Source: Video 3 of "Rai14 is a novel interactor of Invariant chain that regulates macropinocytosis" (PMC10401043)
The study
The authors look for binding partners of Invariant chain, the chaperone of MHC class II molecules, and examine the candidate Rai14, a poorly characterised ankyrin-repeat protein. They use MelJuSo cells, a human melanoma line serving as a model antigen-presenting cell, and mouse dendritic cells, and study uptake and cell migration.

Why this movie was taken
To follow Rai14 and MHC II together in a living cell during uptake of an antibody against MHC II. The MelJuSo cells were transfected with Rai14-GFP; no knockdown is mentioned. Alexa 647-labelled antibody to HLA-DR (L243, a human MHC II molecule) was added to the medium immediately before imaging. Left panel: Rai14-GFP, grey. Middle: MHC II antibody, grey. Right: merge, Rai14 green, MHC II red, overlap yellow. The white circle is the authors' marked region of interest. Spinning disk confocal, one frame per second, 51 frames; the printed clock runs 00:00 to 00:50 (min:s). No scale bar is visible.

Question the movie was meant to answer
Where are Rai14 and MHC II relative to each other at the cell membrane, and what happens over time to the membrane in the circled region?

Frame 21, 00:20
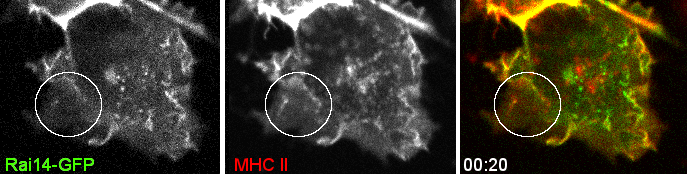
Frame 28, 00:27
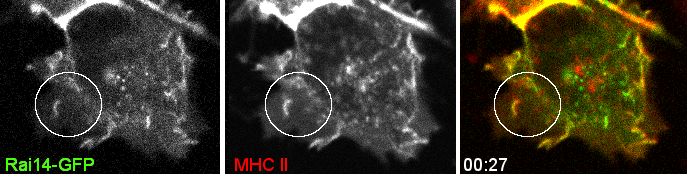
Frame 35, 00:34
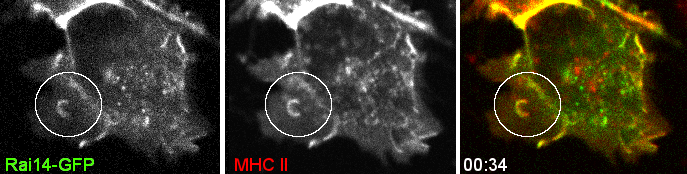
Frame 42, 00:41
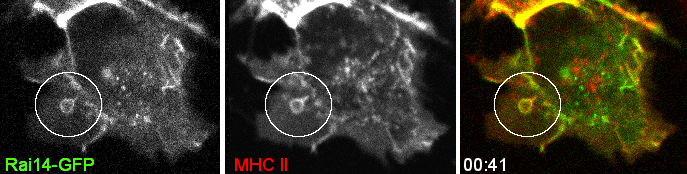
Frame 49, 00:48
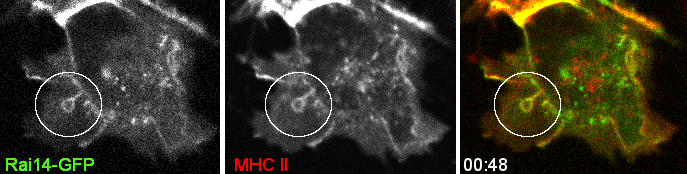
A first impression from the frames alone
Rai14 joins an MHC II ridge late, fills the closing lips last and then stays after apparent closure. Frames: the ridge is clear in MHC II by 00:20 while Rai14 is faint. Rai14 becomes clear in the crescent from about 00:23, is weak at the advancing tips of the C at 00:34, lines the ring by 00:38 and remains to 00:50. Inference: Rai14 is added to membrane already folding, rather than starting the fold, and is not released when the ring appears closed. If it is a curvature- or actin-linked scaffold, this order suggests stabilising or finishing a cup. Stacked membranes should raise both signals together, so geometry alone explains the ratio change poorly. It is one event, and a channel delay could exaggerate the weak tips.

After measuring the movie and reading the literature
Rai14 lags MHC II on one fold
In one forming drinking vesicle in one cell, the fold is seen with MHC II while Rai14 is still weak, and Rai14 catches up within about ten seconds; most other new folds in the same cell do not clearly do this.

The claim needs a neutral membrane or cytosolic marker, optical sections and more cups. None exists in these files, and the one test of generality I could run went mostly against it. What follows is one cup in one cell.

In that cup the MHC II ridge is visible by about frame 15, while Rai14 on it is faint until frames 23-24. The Rai14/MHC II ratio steps from about 0.4-0.56 to 0.73-0.76 by frames 26-28, whichever channel defines the ridge. Half-rise times differ by about 2-3 s, with errors near 1 s. At equal MHC II brightness, the young ridge holds about half the Rai14 of ruffles on the right and bottom of the cell, whose own ratio stays steady. Panel shift, saturation, bleaching and the 0.1-0.6 s delay between channels do not explain it.

The first reader's fuller story must be narrowed. MHC II doubles during the same interval, so both proteins load and Rai14 loads proportionally more. After frame 28 Rai14 per pixel is flat in a check while MHC II falls, so the later ratio rise is not clearly added Rai14. Rai14 is weakly present from the start, so a role in starting the fold is not excluded. The lips trail MHC II by roughly 1-2 s, part of which may be acquisition delay; the lag is shortest at the last gap. So Rai14 does not hold back for closure. It is still on the ring 12 s after apparent closure, but sealing is not seen.

It is not shown to be general. Of newborn bright structures found automatically, 1 to 4 of 8 to 15, depending on threshold, show a clear rise in Rai14 share; some are interior puncta. A second ridge at the left edge looks delayed by eye but its fitted lag is within error. Other movies cannot test it.

Delayed enrichment remains the leading reading, just under even odds. Filling of a thin fold by cytoplasm, and a colour-dependent focus offset, remain live. Curvature sensing, actin linkage and stabilisation are untested.

The paper prints this event from 22 s onward and reports colocalisation; its closure argument comes from knockdown, without Rai14 timing. CYRI-A arriving on cups after actin is the nearest counted precedent. What is left as new is a possible few-second lag of Rai14 in one cup: a lead for dual-camera imaging.

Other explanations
1. Cytoplasm or cortex filling a thin new fold: Rai14-GFP, partly cytosolic/cortical, rises as the fold thickens; about 28%. For: levels off at lamella ratio. Against: nothing decisive; needs cytosolic GFP.
2. Focus or chromatic height shift: the fold enters the far-red plane first; about 17%. For: both signals rise together in frames 15-28 and lamella brightens in both. Needs z-stacks.
3. Acquisition delay: 0.1-0.6 s elsewhere, too short for a ridge low for 7 frames, but may account for about half of the tip lag; about 5% for the ridge.
4. Mask bias, clipping, bleaching: about 5%. Mask choice changes the step from 1.9- to 1.4-fold but does not remove it; bleaching and drift give at most about 1.15-fold.

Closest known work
Nearest: PMC8236918 (opened, passages): CYRI-A appears on forming macropinocytic cups about 36 s after actin (n = 25 events) and stays near closure. Same: late arrival on an existing cup. Differs: other protein, actin reference, slower, counted. Left as new here: a possible few-second lag of Rai14 behind MHC II in one cup.
PMC10401043 (opened, source): same event; colocalisation and knockdown, no timing.
PMC8355319 (opened, passages): membrane probe plus AktPH; early recruitment in ruffles, peak after sealing. Right control design, other probe.
PMC13712265 (opened, passages): Ankrd24; recalls RAI14 as founder of the curvature-sensing N-Ank family. Plausibility only.
PMC8590015, PMC3614988, PMC9068211: search summaries only (Phafin2 on new macropinosomes; Rai14 and actin; Rai14 and spine maintenance).

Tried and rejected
Rejected as main cause: misregistration, saturation and global drift, acquisition delay for the ridge, mask choice. Came out against the finding: largest lag at the final gap (smallest there); second ridge lag (0.6-0.8 s, within +-1 frame error; its rise is 0.98-1.20-fold in checks, although 0.50 to 0.70); generality across newborn structures. My first scan missed the crescent itself, so a check alone is not a valid negative; a check includes it at four of five thresholds but its 0-2 versus 5-11 s window ends before the crescent's step. My earlier statement that MHC II brightness changes little is withdrawn. Masks at frames 49 and 51 of a check were too small. Cannot be run here: cytosolic GFP, membrane dye, z-stacks, actin, knockdown timing.

